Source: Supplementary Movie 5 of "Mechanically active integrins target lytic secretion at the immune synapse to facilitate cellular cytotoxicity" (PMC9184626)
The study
The authors use patterned surfaces, DNA tension sensors and killing assays on mouse cytotoxic T lymphocytes (CTLs) to ask how receptors and mechanical force at the synapse relate to the release of lytic granules.

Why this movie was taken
Talin is a scaffold protein that links integrins, such as LFA-1, to F-actin. Here OT-1 Cas9 CTLs express a guide RNA against talin (label "Talin CR"); a separate movie shows non-targeting controls. The cells sit on glass coated with two molecular tension probes, DNA hairpins that become fluorescent when pulled open by a force of about 4.7 pN. One carries ICAM-1, the LFA-1 ligand (Cy3B); the other carries pMHC, the T-cell receptor ligand (Atto647N). Three greyscale panels show the same field: left, IRM (interference reflection, showing cell contact with the glass); middle, ICAM-MTP; right, pMHC-MTP. Frames are 20 s apart, clock in MM:SS, from 00:00 to 12:40. Scale bar 8 µm.

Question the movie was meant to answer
When talin is depleted, do CTLs pull on each of the two ligands, and where and when does any signal appear under the cells?

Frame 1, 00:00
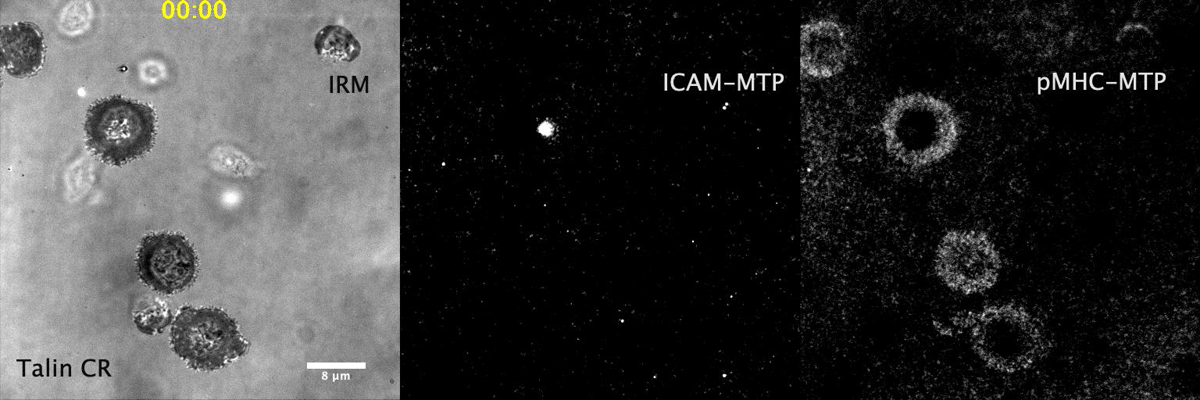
These CTLs have already attached and are pulling on pMHC through their T-cell receptors, with no matching sign of force on ICAM-1. In a normal CTL synapse, TCRs recognise pMHC while LFA-1 grips ICAM-1. Actin polymerising at the edge and flowing inward loads both receptors, and talin couples LFA-1 to that actin and helps hold the integrin in its high-affinity state. Removing talin therefore asks whether integrin pulling fails while TCR pulling survives; each probe reports only forces above about 4.7 pN.

Several cells have spread into broad, close contacts, dark in IRM with finely ragged margins that probably reflect small actin-driven protrusions. Beneath them the pMHC probe is opened mostly in a peripheral ring. In the largest cell the ring surrounds a dark centre, where patchy bright IRM suggests the membrane sits further from the glass. A small cell shows only a faint pMHC arc, and other pale, blurred cells have not made close contact.

No ICAM-MTP signal follows any footprint. One intense spot lies at the largest cell's edge, but it is isolated and could be a probe aggregate or debris. Because the cells are already spread, 00:00 is not the moment of contact, so an earlier, brief ICAM-1 pull could have been missed.

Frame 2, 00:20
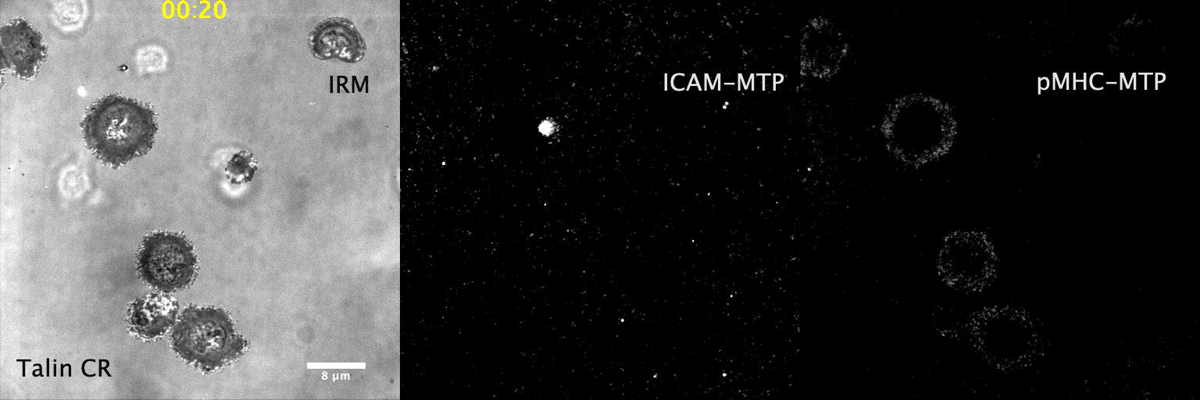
The talin-depleted CTLs are still making new contacts and spreading, so the early steps of synapse formation do not need detectable pulling on ICAM-1. One cell that was hovering pale above the glass now has a small, dark IRM footprint. The small cell between the two lower CTLs and the one near the upper right have both widened their contacts. TCR binding to pMHC, driving actin polymerisation at the edge, could power this; weak LFA-1 adhesion below 4.7 pN could help.

The established cells keep their peripheral rings of pMHC pulling, with force absent or undetectable at the centre. The rings are dimmer, but the cell-free background fell too, so bleaching or display scaling is likely and this is not evidence of weaker pulling. That loss could also hide faint signal under the new contacts.

No ICAM-MTP signal appears even beneath the newly landed cell, an early contact. The bright spot has not moved or changed, which favours an aggregate or debris.

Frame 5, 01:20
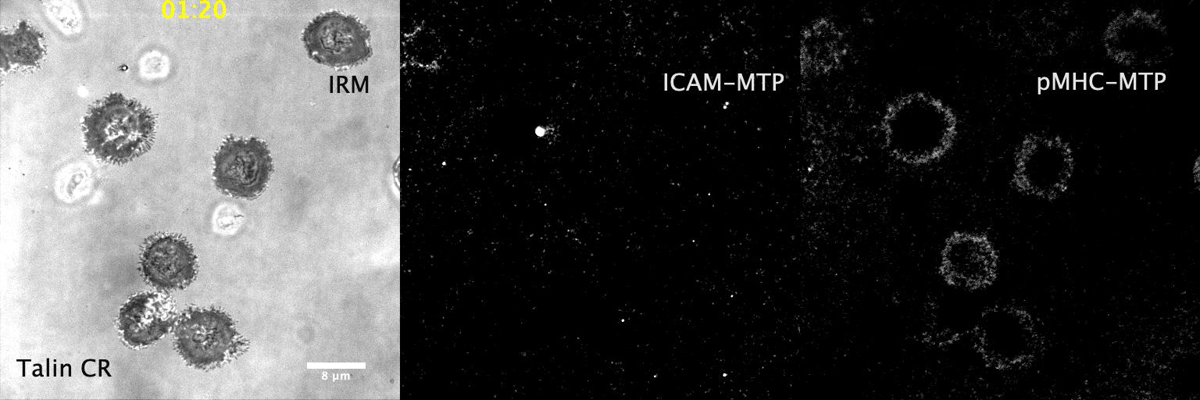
Talin-depleted CTLs take only tens of seconds to go from first contact to TCR pulling. The newly landed cell spreads fastest in the first 20 s, from a footprint of about 4 µm to 7 µm, then slows. Faint pMHC pulling accompanies that burst and strengthens into a ring as its margin turns ragged. Actin polymerising outward and flowing back probably drives both spreading and TCR loading. The upper-right cell also fills its notched contact and gains a pMHC ring, while another TCR signal begins at the right edge. Established rings look brighter, but rising background limits that comparison.

Beneath the partly visible upper-left cell, LFA-1 begins to pull: ICAM-MTP signal rises from 00:40 and by 01:20 forms arcs around the edge of that cell's contact, several times brighter than nearby glass. Because it follows the footprint, it is probably real integrin force rather than background. LFA-1 pulling is therefore not lost in every cell; residual talin or incomplete editing could explain it. No other footprint, including the new one, has a distinct ICAM-MTP pattern.

The intense ICAM-MTP spot has shrunk to about half its area and shifted inward by about 1 µm, so it is not fixed to the glass; it may be cell-associated debris or an aggregate.

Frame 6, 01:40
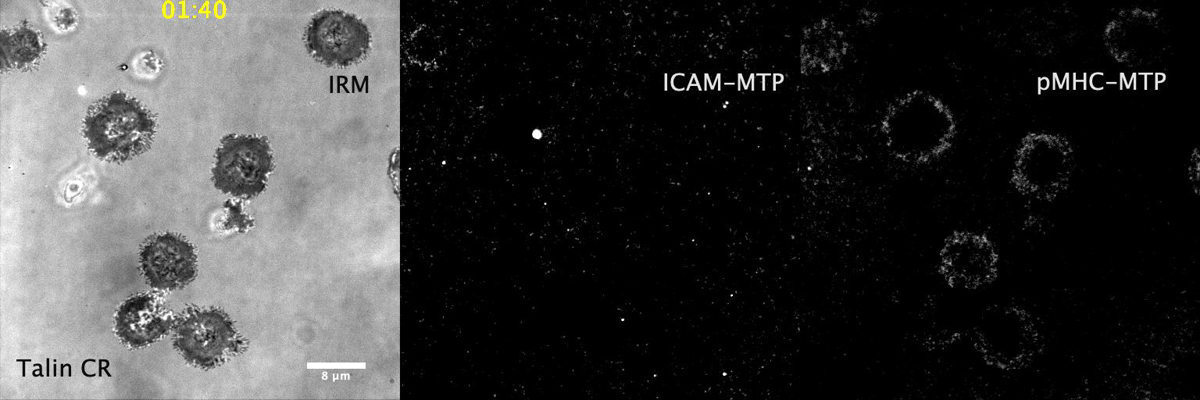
Three more talin-depleted CTLs are making close contact, so this step too proceeds without detectable LFA-1 pulling. The pale cell below the central-right CTL showed only a thin dark streak at its edge at 01:20, perhaps a protrusion touching down. Within 20 s it has put out an irregular, lobed footprint about 4 µm across, while the rest of the body still hovers. Local TCR engagement probably triggers actin-driven spreading from that first touch; contact with the neighbouring CTL may also help. Two upper pale cells are slightly earlier: the one nearer the largest CTL has only small dark patches along one margin, and the one beside the upper-left edge cell has set down a small dark patch.

A few faint pMHC-MTP specks lie near the lobed footprint and the upper-left newcomer, consistent with TCR pulling beginning but close to background. None of the new contacts has distinct ICAM-MTP signal. The upper-left edge cell keeps its ICAM-MTP arcs, so its LFA-1 pulling is sustained rather than a flicker.

Established cells keep their pMHC rings and ragged margins. The intense ICAM-MTP spot stays at its smaller size and shifts slightly further inward; it still resembles cell-associated debris more than synaptic force.

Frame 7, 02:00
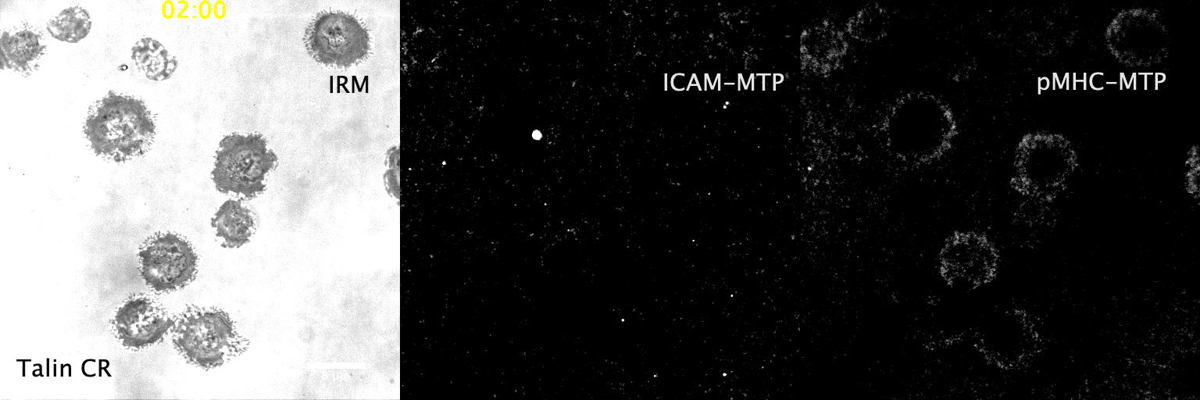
Three talin-depleted CTLs now turn tentative touches into broad contacts within one 20 s step, so rapid spreading does not require detectable LFA-1 pulling. The cell with the lobed footprint has filled it into a ragged, nearly round contact about 6 µm across, and its body no longer hovers to one side. The two upper pale cells spread too, one still with gaps where its membrane stays off the glass. Actin polymerisation, probably driven by TCR signalling, would push the membrane down and outward and close such gaps.

TCR pulling follows closely: the upper-left newcomer gains a faint pMHC-MTP ring, while the lobed cell has only dim signal. The central-right CTL keeps remodelling, extending a side lobe while retaining its ring. LFA-1 pulling continues only in older contacts: the upper-left edge cell keeps an ICAM-MTP ring, dimmer than at 01:20, and ICAM-MTP specks begin to gather beneath the fully spread upper-right CTL. The three newcomers show none above background.

The whole IRM field brightened, so paler footprints do not mean looser adhesion; the hovering cell beside the largest CTL may have left or be masked.

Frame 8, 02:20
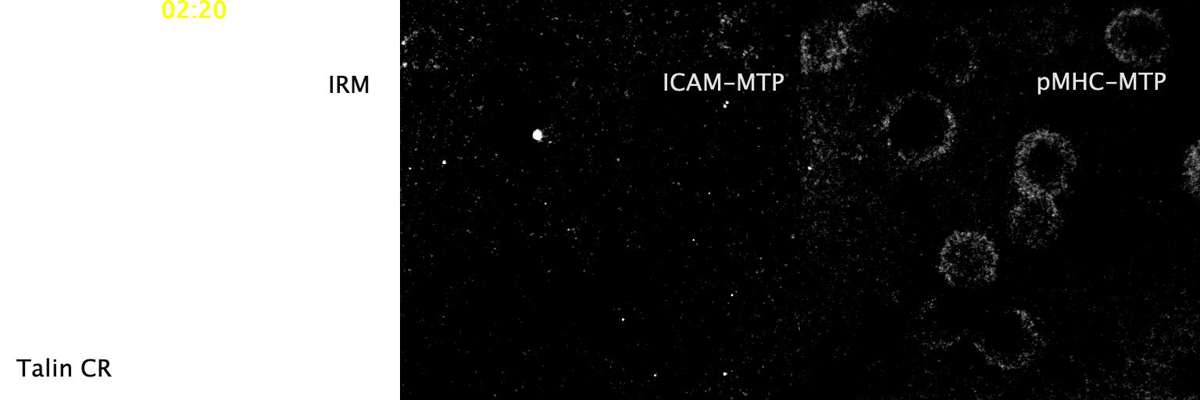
The two newest talin-depleted contacts now pull clearly on pMHC, so TCR force follows spreading with a short lag, and still without distinct ICAM-MTP signal. The cell that first put down a lobed footprint at 01:40, and had only dim signal at 02:00, now opens probes across much of its contact, about 40 s after that footprint formed. Its signal is still diffuse, with little of the dark centre seen in older synapses. Probably TCRs are first loaded throughout the young contact, and force concentrates at the edge as actin clears from the middle. The upper pale cell, patchily attached at 02:00, gains a faint, incomplete ring.

Established CTLs keep their peripheral pMHC rings. A second cell now begins to pull on ICAM-1: beneath the upper-right CTL, ICAM-MTP specks arrange into an open arc inside its pMHC ring, more than two minutes after it began spreading. The upper-left edge cell keeps its own arcs. LFA-1 force is thus absent from most footprints but not from all, perhaps because editing left some cells with talin.

The IRM panel is saturated, so its blankness does not mean detachment; the persistent pMHC rings show these cells are still engaged, but spreading cannot be judged here.

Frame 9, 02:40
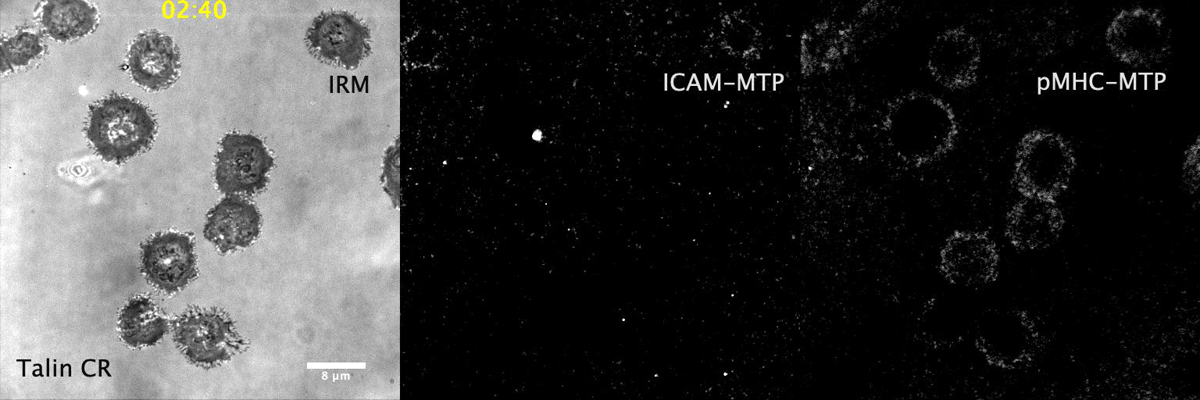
The youngest talin-depleted CTLs are maturing from touchdown contacts into full synapses, and their TCR pulling is reorganising into the peripheral ring seen in older cells. The cell that landed with a lobed footprint has widened from about 6 µm at 02:00 to nearly 8 µm, with a few pale gaps where membrane still sits off the glass. Its pMHC-MTP signal, diffuse at 02:20, now looks stronger at the rim than the centre. The upper newcomer's partial ring is more complete. This fits force moving outward as actin clears from the middle, though actin is not imaged and dim signal makes the change tentative.

The established CTLs stayed spread and finely ragged throughout. The pale object beside the largest CTL was masked rather than gone, and still makes no close contact.

The upper-right CTL strengthens its pull on ICAM-1: within 20 s its open arc of ICAM-MTP signal has become a nearly closed ring, about five times brighter than nearby glass. This is distinct LFA-1 force, building only after the cell has stopped widening at about 8 µm. The upper-left edge cell also keeps its signal; most footprints show none.

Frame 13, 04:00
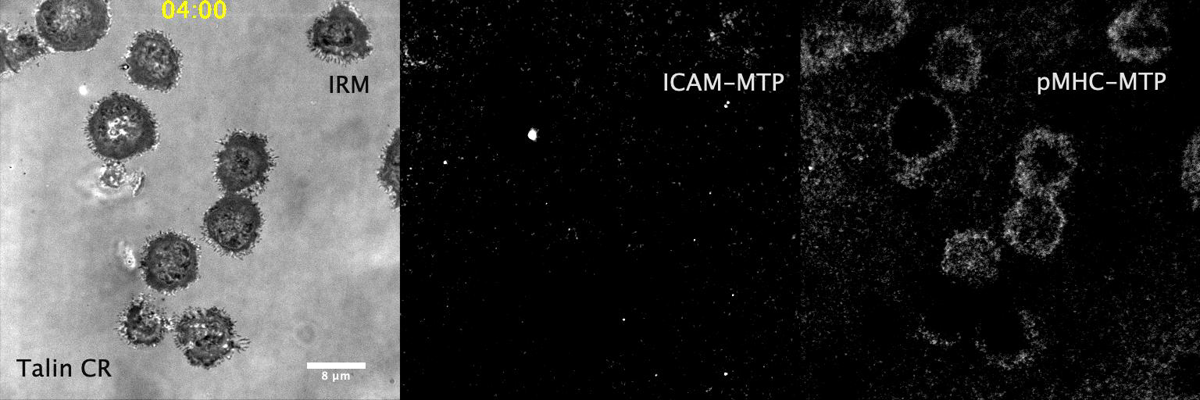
The talin-depleted CTLs still begin TCR pulling almost as soon as they touch down. The pale cell beside the largest CTL hovered and shifted until 03:40, then by 04:00 had set down a mottled patch and a separate curved edge. pMHC-MTP specks already cluster at this contact, with no distinct ICAM-MTP signal. Local TCR engagement probably triggers the actin growth that will join such patches. The cell that landed at the upper left by 02:00 has also widened its contact and pMHC signal.

The upper-right CTL pulls on ICAM-1 in a burst. Its ICAM-MTP ring closes and peaks at 03:00–03:20, about seven times brighter than nearby glass, then fades and breaks into clusters by 04:00, while its strong but incomplete pMHC ring continues. LFA-1 can thus release while TCRs keep pulling; in migrating naive T cells on similar probes both forces were highly transient (PMC8880789). Residual talin could allow this pull. Only the upper-left edge cell shows comparable signal.

The lower-middle CTL lost its bright central gap and now opens pMHC probes across its middle, so force need not stay peripheral: closer membrane could let central TCRs pull. The largest CTL keeps its raised, signal-poor centre. Rising pMHC background prevents judging overall force strength.

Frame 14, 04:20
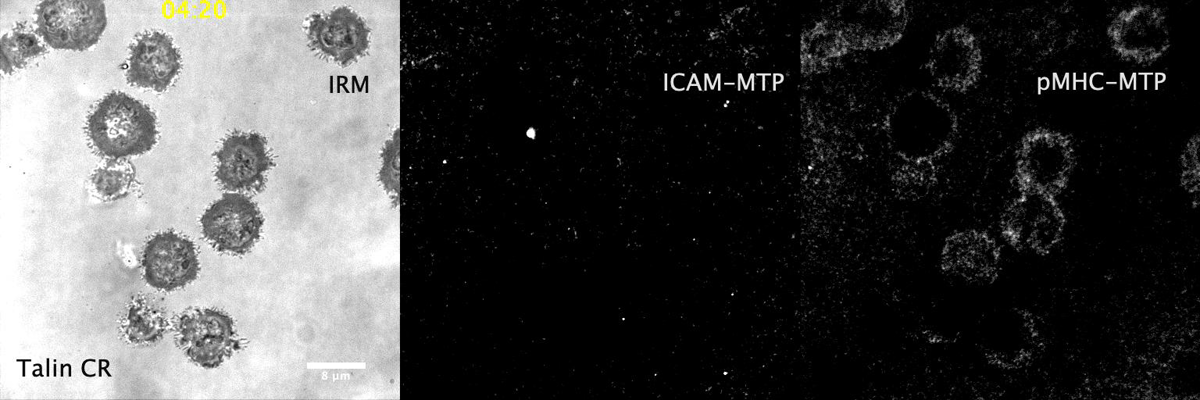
The newest talin-depleted CTL has joined its separate touchdown points into one contact in 20 s, and its TCRs are already pulling across it. Beside the largest CTL, the mottled patch and curved edge seen at 04:00 now belong to a single footprint about 6 µm across. Its close-contact core is ringed by membrane still off the glass, with a thin outer margin touching down beyond. Actin growth from the first engaged TCRs probably pushed that margin out, leaving the gap to close later. Diffuse pMHC-MTP signal spreads beneath the cell, with no distinct ICAM-MTP signal, so LFA-1 pulling is again not detectable during spreading.

The CTL that landed at 01:40 still pulls on pMHC more at its rim than its centre, which looks paler in IRM. Central membrane may be lifting there, but IRM brightened overall. The upper-right CTL keeps an incomplete pMHC ring while its ICAM-MTP signal fades further, to about half its peak, so its LFA-1 pull is waning independently of TCR force. The lower-middle CTL still pulls centrally.

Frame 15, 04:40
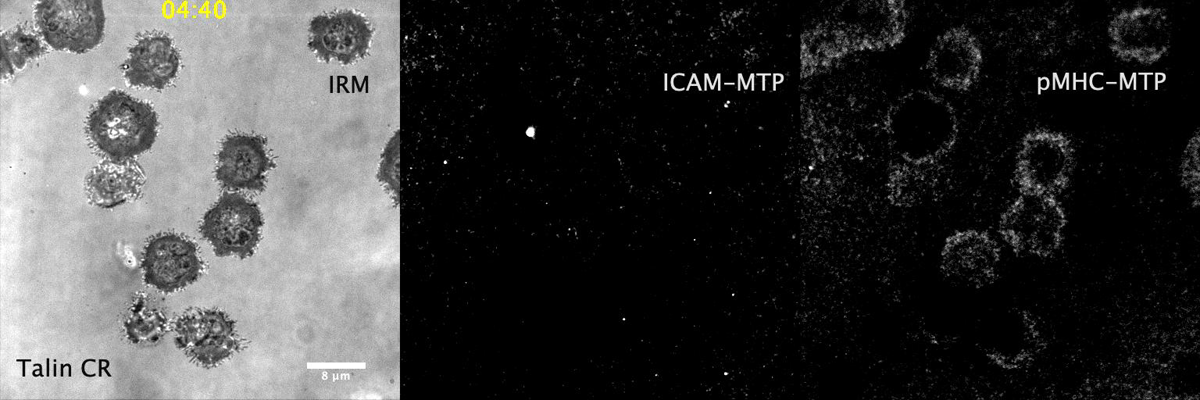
The newest talin-depleted CTL, beside the largest one, is closing the gap beneath its membrane while still spreading, without a detectable LFA-1 pull. At 04:20 its close-contact core and outer margin were separated by raised membrane. By 04:40 a fine mosaic of close and raised patches fills much of that gap, and the footprint has widened from about 6 to 8 µm. Growing actin probably presses the membrane down at many points as TCRs bind. Its far edge is now dark and close to the glass, while the side facing the largest CTL remains partly raised.

Its pMHC-MTP signal is faint and uneven, favouring one side, so TCR loading is still partial with no mature ring. No distinct ICAM-MTP signal lies beneath it.

The lower central-right CTL becomes more angular as its margin remodels, keeping its pMHC signal. The lower-middle CTL's centre looks emptier of pMHC-MTP signal, so its central pulling may be transient, but the difference is close to noise.

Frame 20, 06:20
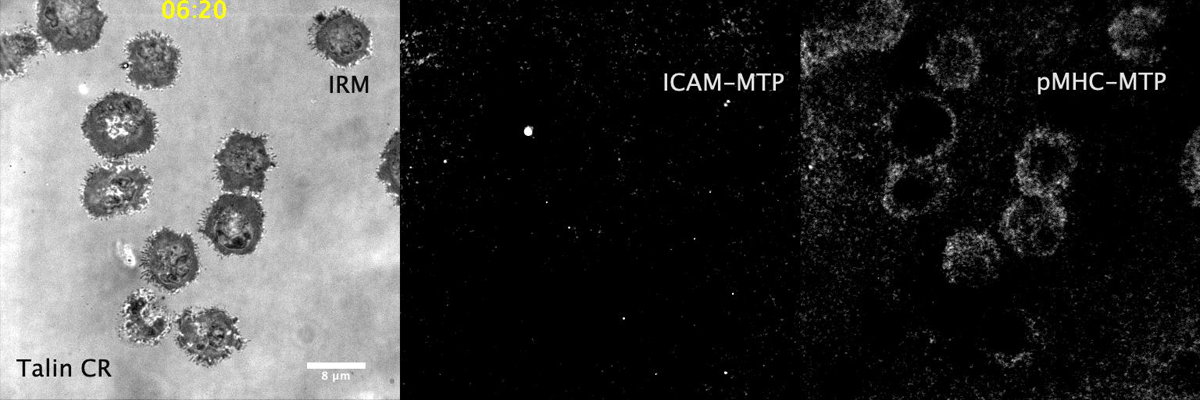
The newest talin-depleted CTL, beside the largest one, has matured from a patchy landing contact into a ring-shaped synapse, so TCR force can organise without detectable LFA-1 pulling. Its scattered raised patches persist until about 05:00, gather toward the middle by 05:20, and by 05:40 form a pale centre inside a broad, close-contact rim. Its pMHC-MTP signal hollows over the same steps, giving a clear ring by 06:00, about two minutes after touchdown. Probably actin clears centrally while edge flow keeps loading TCRs; the lifted membrane itself could also put central pMHC out of reach.

The small lower-left CTL goes the other way: it had pulled on pMHC in a one-sided arc, but that arc dwindles to sparse specks as its contact breaks up after 05:00 into a dark crescent around raised membrane. Weak TCR engagement, poor adhesion without talin or declining cell health could each explain losing both together.

LFA-1 pulling stays confined to the upper cells: the upper-left edge cell brightens again in ICAM-MTP by 06:20, and the upper-right CTL holds a weak remnant of its earlier ring. None marks the new synapse.

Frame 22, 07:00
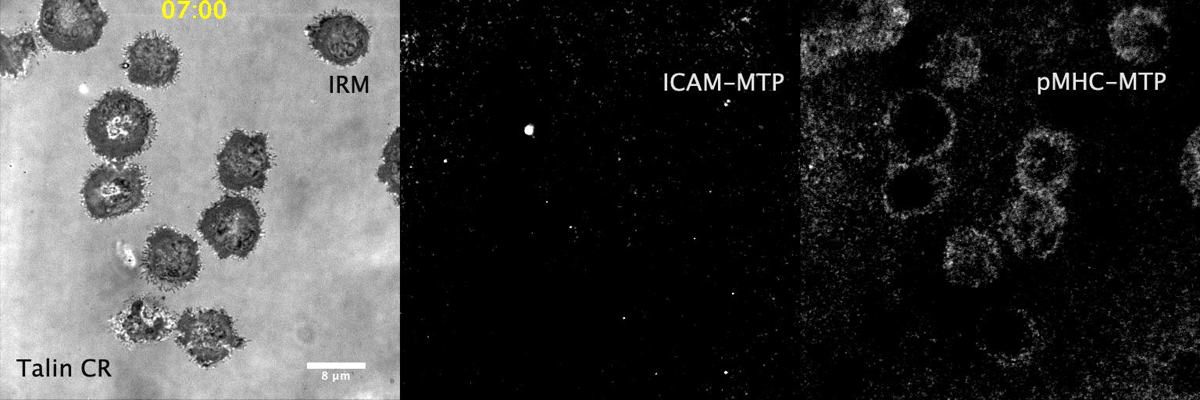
The talin-depleted CTLs are tightening contacts they already have rather than making new ones, but closer contact does not bring more TCR pulling. In the newest ring-forming CTL, beside the largest one, the last raised patches near the margin disappear and close contact becomes a more continuous rim, just over 8 µm across, around a compact lifted centre. Yet its pMHC ring thins and dims over these steps while its larger neighbour's ring holds, so fewer of its TCRs seem to be loaded even though the footprint has not shrunk. Central actin clearing may be spreading outward, or probe may have been used up beneath it.

The lowest CTL closes many of its membrane gaps but still pulls on pMHC in a one-sided arc. The small cell beside it flattens into a ragged, irregular contact without clear pMHC signal, so its synapse still fails.

The lower central-right CTL becomes angular, its pale centre turns mottled, and its pMHC signal grows patchier. Edge remodelling and central membrane settling could both redistribute force. LFA-1 pulling persists under the upper-left edge cell and weakly under the upper-right CTL.

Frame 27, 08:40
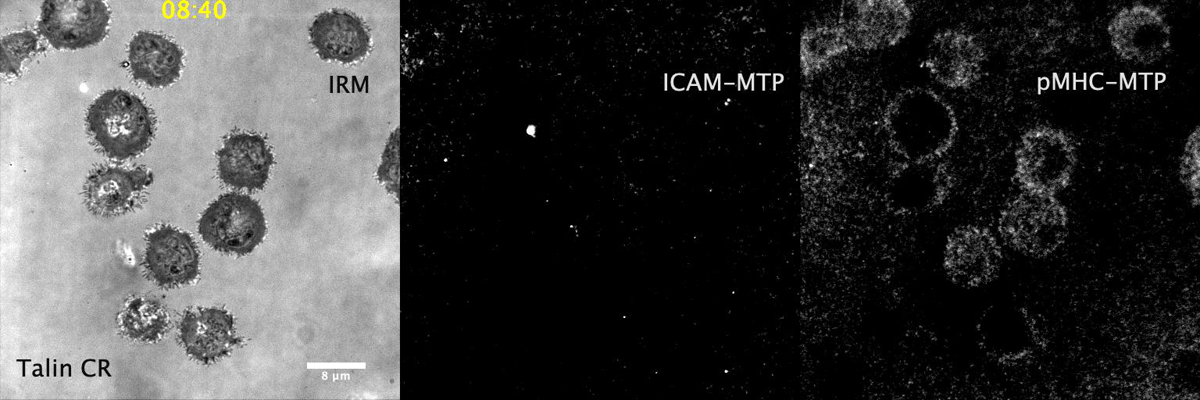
The newest talin-depleted CTL, below the largest one, is losing part of its synapse, so a TCR-force ring can form without detectable LFA-1 pulling yet not be stable. Its smooth rim still looks intact at 07:20, but from 07:40 the margin draws in. By 08:40 its continuous contact has shrunk from more than 8 to 6–7 µm, edged by long, thin processes, probably retraction fibres still holding the glass. A dark lobe extends from one side, perhaps new exploration. Its pMHC ring, already thinning while the contact was still broad, now breaks up, so falling TCR load came before the retraction and may have contributed to it. Weak integrin anchorage could also let contraction win, and normal disengagement is possible.

Its large neighbour keeps its ring and raised centre. The lower central-right CTL rounds up its angular outline and regains a pale centre, though its pMHC signal stays patchy. The upper-right CTL's pMHC signal opens into a clearer, off-centre hollow, and it keeps weak ICAM-MTP signal, as the upper-left edge cell does more strongly. No ICAM-MTP signal accompanies the retraction.

